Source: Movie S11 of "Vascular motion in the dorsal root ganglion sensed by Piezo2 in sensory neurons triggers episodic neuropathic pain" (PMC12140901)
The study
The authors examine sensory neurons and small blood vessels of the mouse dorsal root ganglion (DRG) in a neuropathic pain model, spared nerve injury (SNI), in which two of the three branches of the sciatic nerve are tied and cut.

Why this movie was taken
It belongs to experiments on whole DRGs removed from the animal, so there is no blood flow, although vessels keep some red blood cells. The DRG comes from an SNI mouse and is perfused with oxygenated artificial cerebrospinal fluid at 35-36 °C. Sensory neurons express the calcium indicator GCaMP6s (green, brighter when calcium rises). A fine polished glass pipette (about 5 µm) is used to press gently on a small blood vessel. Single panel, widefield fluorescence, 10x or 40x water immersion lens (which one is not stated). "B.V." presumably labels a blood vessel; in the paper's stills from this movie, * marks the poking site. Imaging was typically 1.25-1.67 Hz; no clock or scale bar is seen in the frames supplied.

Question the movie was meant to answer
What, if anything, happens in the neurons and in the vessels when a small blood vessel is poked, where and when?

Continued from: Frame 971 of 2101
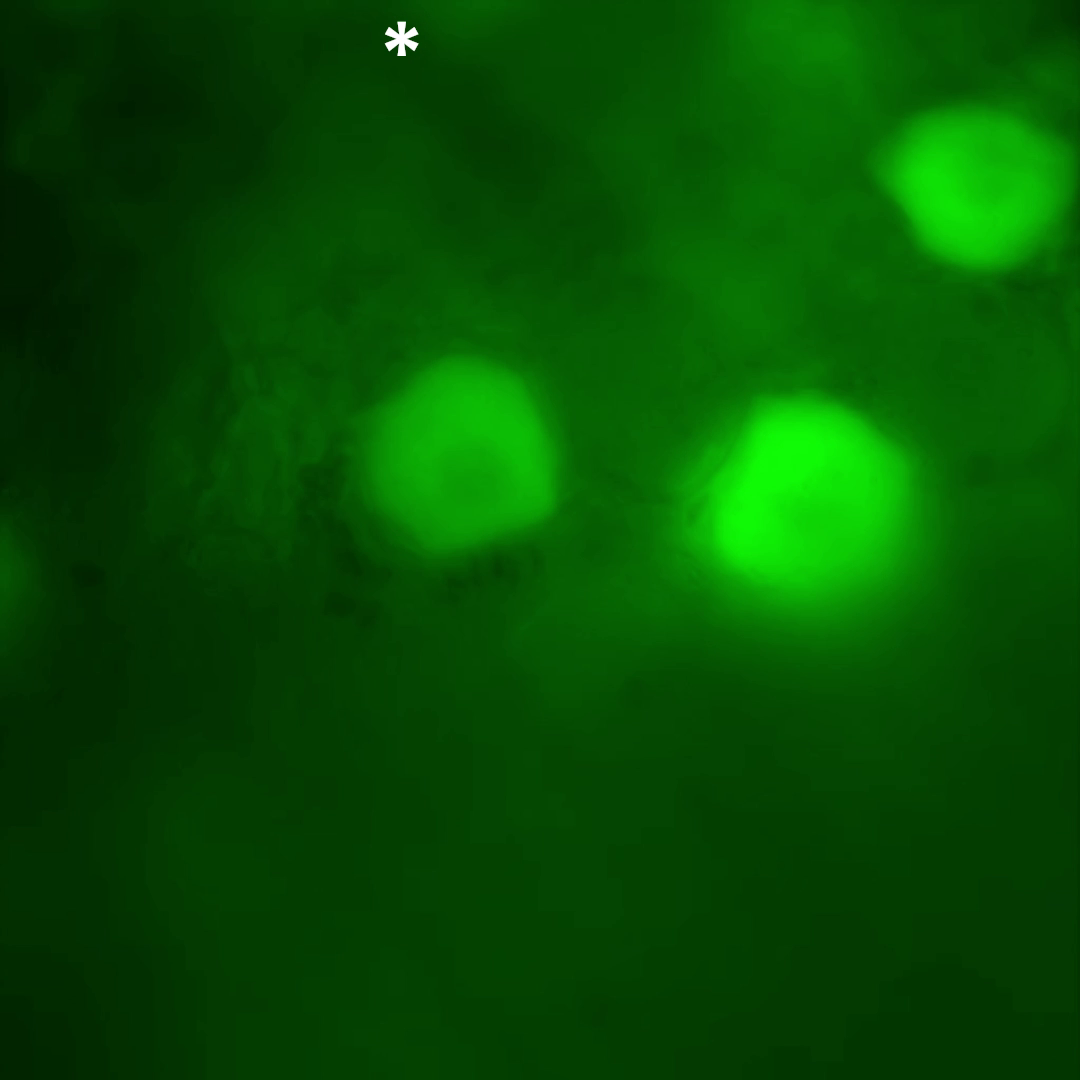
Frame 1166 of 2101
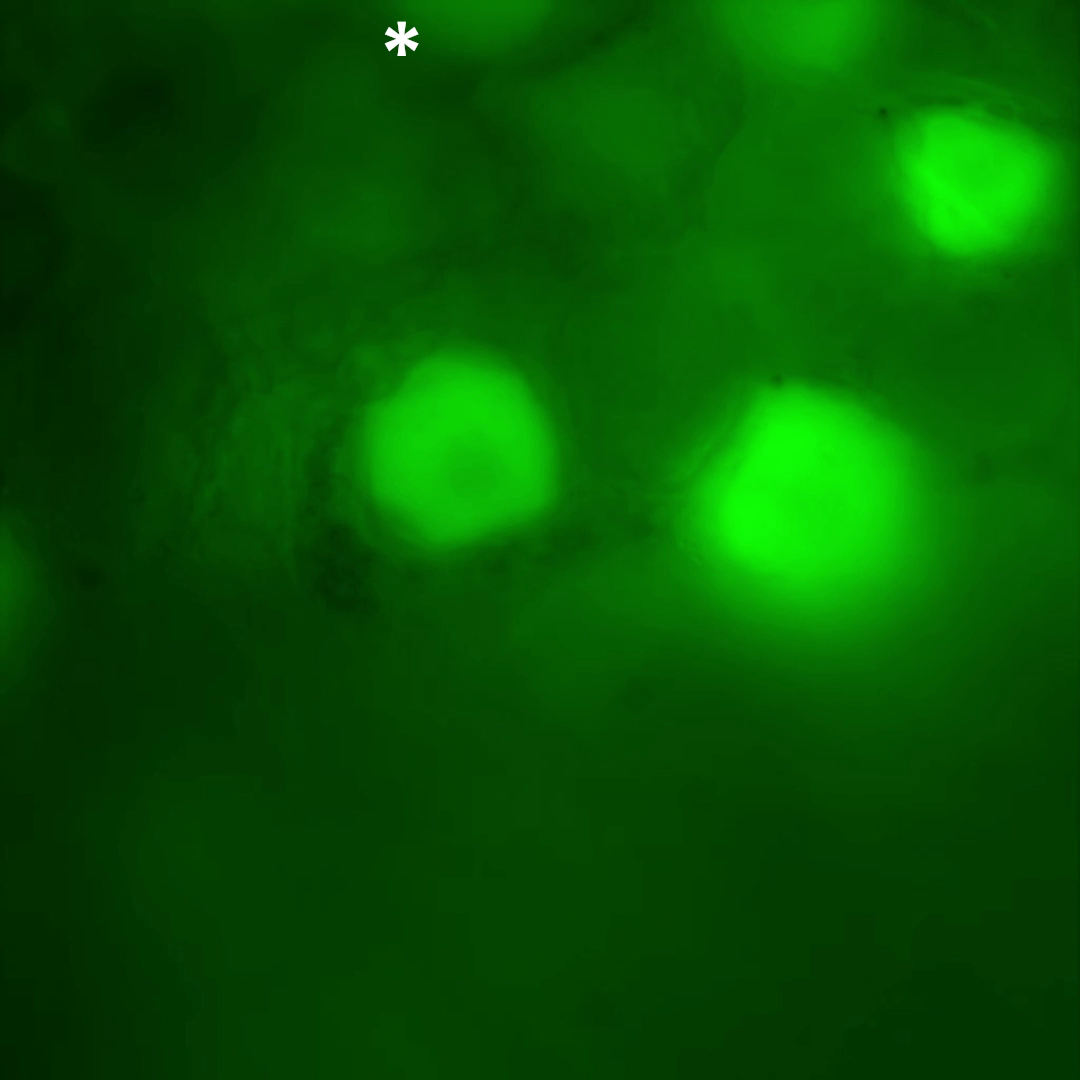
The edge neuron gains calcium slowly at first, and a shift in tissue depth then overtakes the scene; no burst appears. Between frames 973 and 1037 the edge cell's GCaMP6s climbs steadily by about 7%, while the haze is flat, the paler and brightest somata hold and no border changes, so neither focus nor illumination explains it. About ten images, or 6-9 s if none were dropped, suits repeated spiking or slow entry. A small shared step at about frames 1045 to 1069 then lifts every region. By frame 1133 the edge cell shrinks to a smaller, streaked profile, two blurred somata beyond it and near the asterisk emerge, and dark seams appear between cells, while the large dim soma's outline fades. Those are mainly new optical levels, so activity there cannot be judged.

The paler soma is a second calcium candidate: it keeps its outline and dim, probably nuclear interior yet is clearly brighter at frame 1166. Focus still contributes, and the brightest soma is again near the detector's ceiling.

The dark clump beside the paler soma, probably retained red cells, looks denser, which defocus alone could produce. Tissue pressed near the asterisk might tilt this way, but no pipette or constriction is visible.

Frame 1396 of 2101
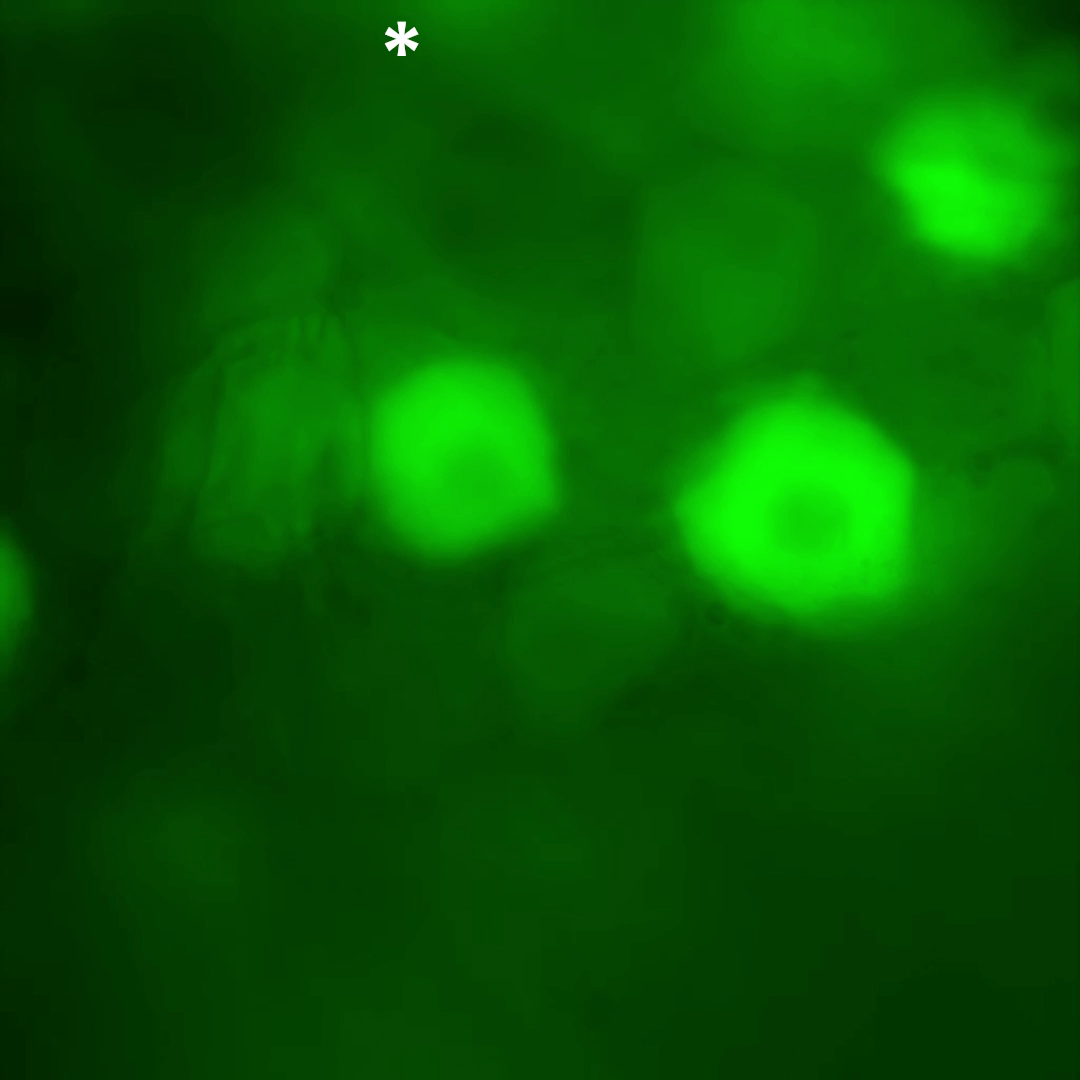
A neuron deep in the gap between the paler and brightest somata has a brief calcium transient, the first clear one in this movie. A soft glow, about as wide as the brightest soma, rises there from about frame 1273, peaks near 1297 about a quarter above its start and is gone by 1333. That is ten images, or 6-8 s at the stated rates if none were dropped. The neighbouring somata keep their borders and positions and the distant haze stays flat, so neither focus nor illumination explains it; spikes opening calcium channels, then extrusion, would. Fine dark lines crossing the gap, perhaps fibres, satellite-glial borders or vessel wall, appear in silhouette while it glows.

Before this, the paler soma gains about 7% between frames 1166 and 1243 and then stays raised, fitting slow calcium entry, though its surroundings brighten somewhat too.

From about frame 1340 the tissue shifts in depth. The brightest soma gains a crisp border and nuclear outline just as the edge cell blurs, the large dim soma returns and another dim soma emerges between the paler and brightest cells; these were out of focus, not activated. The clump of probable red cells fades at the same step, so its density was focal, not congestion. Fine curved lines now cross the patch beside the paler soma, perhaps connective tissue or a vessel wall. No pipette contact or constriction is evident.

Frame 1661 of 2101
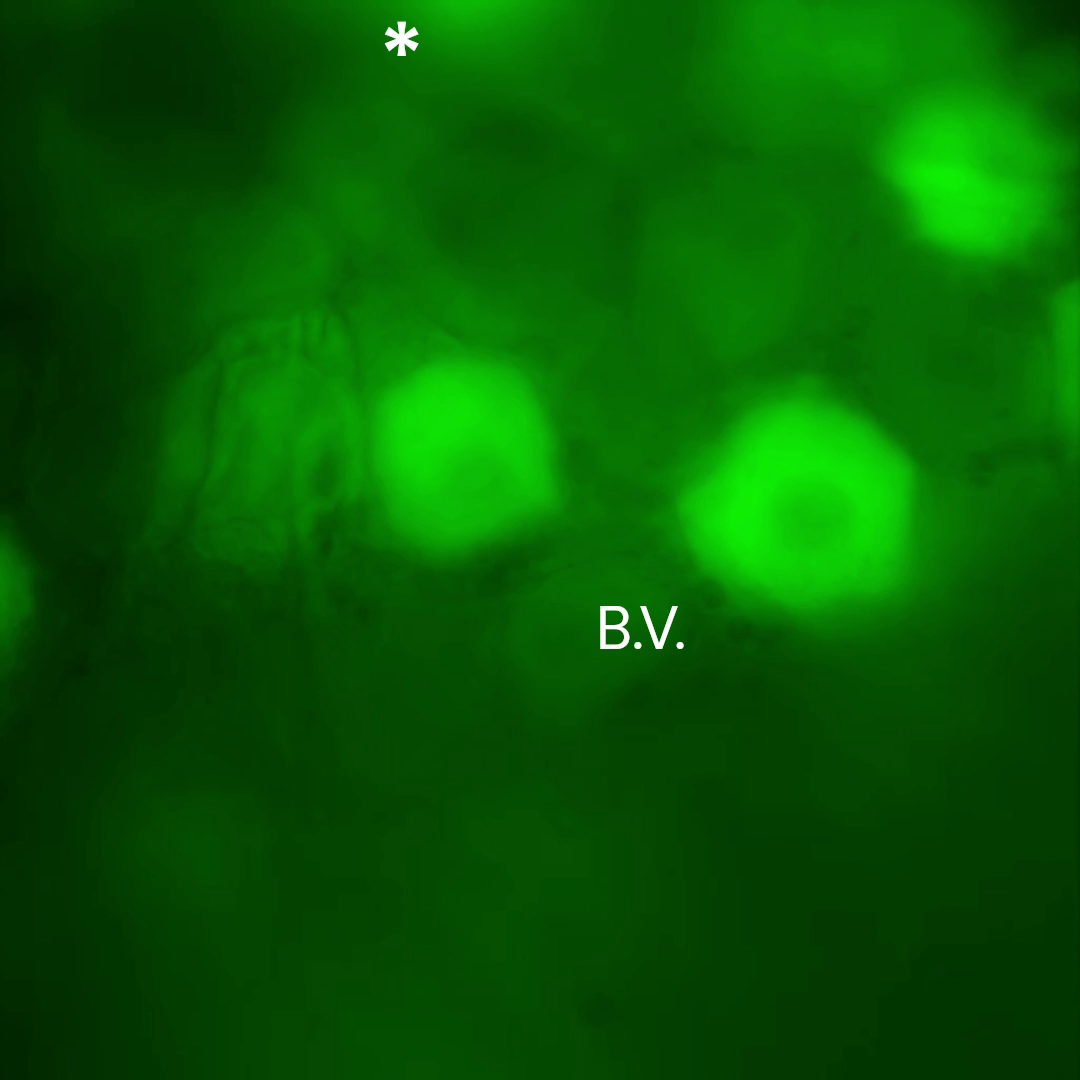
Three neurons become active at overlapping but different times, the busiest stretch so far. One beside the paler soma, toward the asterisk, has a large calcium transient: its soft-edged GCaMP6s signal climbs from about frame 1393 to a peak near 1489, over half above its starting level, and loses most of that by 1541, staying a little raised. The rise and fall take about 25 images, or 15-20 s if none were dropped. While it is rising, the deep source between the paler and brightest somata flashes again, peaking at 1457 and more weakly at 1525, each time for only a few images. A soma at the edge of the view beside the asterisk brightens from about frame 1400 to 1513, by roughly a third, and remains bright to 1661.

The paler, edge and brightest somata keep their borders and the distant haze is flat, so focus and illumination cannot produce three separate time courses. Spikes opening voltage-gated calcium channels, followed by extrusion, would; the soma by the asterisk probably keeps firing or clears calcium slowly. The already bright somata only dim slowly, as bleaching could do.

The first rise precedes the B.V. label, which returns at frame 1477 beside the flashing gap. No pipette contact is visible, so poke-evoked and spontaneous firing remain equally open. No vessel constriction is evident.

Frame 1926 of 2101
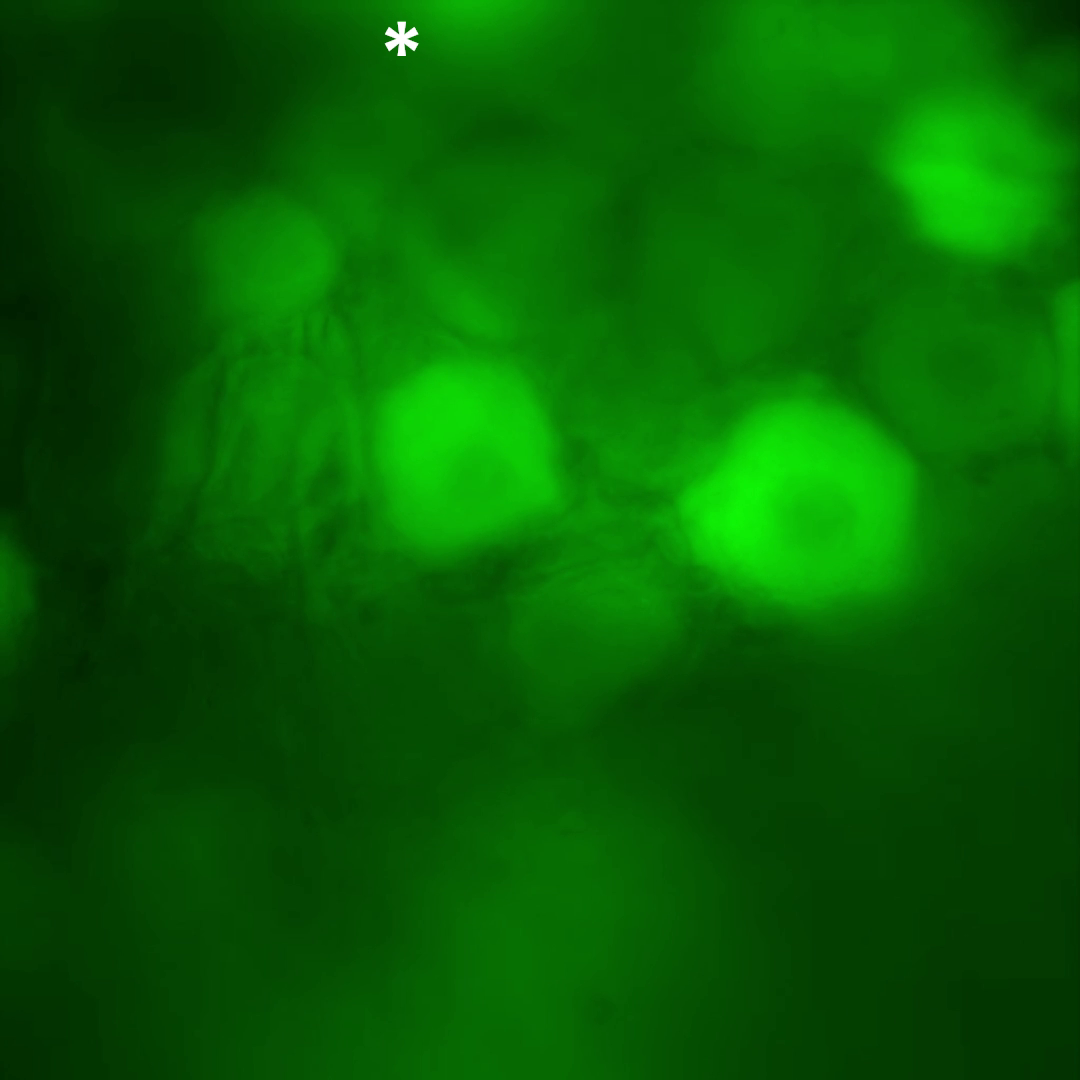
Several neurons gain calcium in a staggered sequence, extending the activity of the last interval. The deep source between the paler and brightest somata flashes at about frames 1705, 1757 and, more weakly, 1849, each for a few images; the dim soma beneath it joins clearly in the second flash. The brightest soma rises only about 3% with each, so it is mostly lit by its neighbour. From about frame 1709 the neuron toward the asterisk brightens again where it gave its earlier transient, reaching a plateau by 1841 and appearing as a rounder, sharper profile, perhaps a second soma overlapping the first. A ring-like soma between the brightest and edge cells gains between 1797 and 1841, and a broad out-of-focus soma farther from the asterisk rises abruptly from about 1821. A large soma on the asterisk side of the paler one, dark until now, brightens slowly throughout.

The paler and edge cells keep their borders while slowly fading and the distant haze is flat, which argues against focus or illumination. From 1705 to 1881 is only about 30 images, or 18-24 s if none were dropped. Recruitment at that pace could reflect independent spiking or, as a guess, a signal from a deformed vessel or satellite glia; in other work, activating P2X7 receptors, probably on satellite glia, excites many DRG neurons through released ATP [PMC9330736]. Fine curved lines in the gap, perhaps vessel wall, show best when it is lit from behind. Neither pipette contact nor clear constriction is visible.

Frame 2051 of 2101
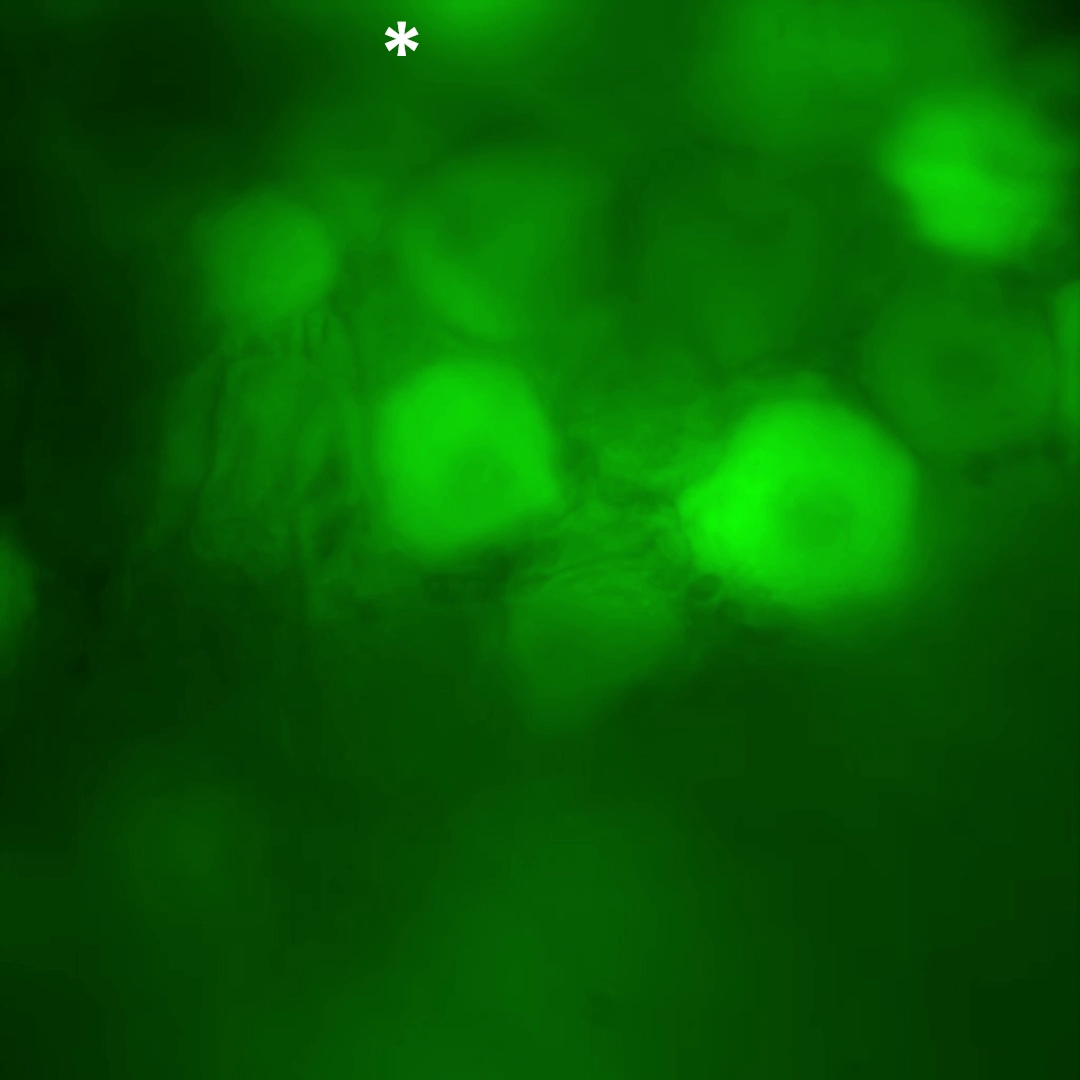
The neurons keep exchanging activity unevenly rather than firing as one. GCaMP6s in the broad, out-of-focus soma farthest from the asterisk climbs to a peak near frame 1969, then loses most of its gain by 2033, in about ten images or 6-9 s if none were dropped, as expected if spiking stops and the cell extrudes calcium. Over the same time the large soma on the asterisk side of the paler one, nearly dark earlier, makes the strongest gain of the interval, rising from frame 1926 to 2051 and showing a bright crescent against a darker part. The dim soma below the gap and the glow in the gap itself also rise, mainly from about 1985, and the neuron toward the asterisk stays raised. The paler, edge and brightest somata fade only slightly in place and the distant haze is flat, so opposite changes in their neighbours are hard to blame on illumination.

Focus may contribute: small dark loops beside the brightest soma, perhaps vessel or satellite-glial borders, become crisper as the gap brightens, though light from behind would also reveal them. Independent spontaneous spiking and a spreading local signal both remain possible. Neither pipette contact nor vessel constriction is visible, so the poke cannot be assigned as the cause.

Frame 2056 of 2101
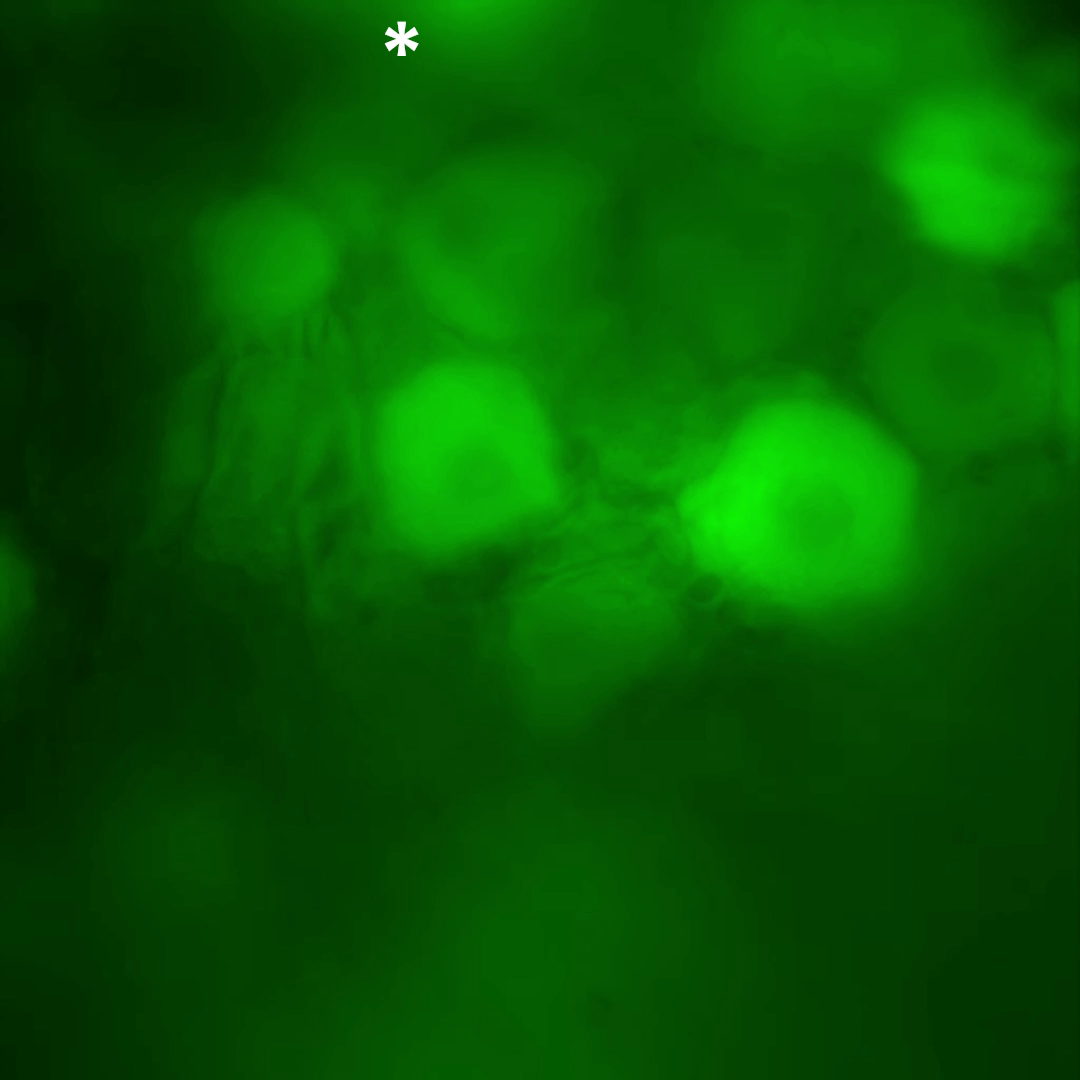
The neurons hold their activity levels over this short interval, with no new transient and no cell joining in. GCaMP6s eases very slightly in the paler soma, in the neuron toward the asterisk and in the haze around them, while all keep their positions. Calcium extrusion after spiking would follow each cell's own timing, so a dip this small and shared is better explained by a slight change in depth or illumination.

A depth change has support: the dim, probably nuclear interiors of the paler soma and the neuron toward the asterisk become a little clearer, as does a small dark loop against the brightest soma. That loop could be a retained red cell or a capillary in cross-section, but this view cannot settle it.

The neuron toward the asterisk remains raised, which fits continued low-rate spiking, though focus could also contribute. The fine curved lines and dark clumps stay put, so I see no vessel constriction, and no pipette contact.

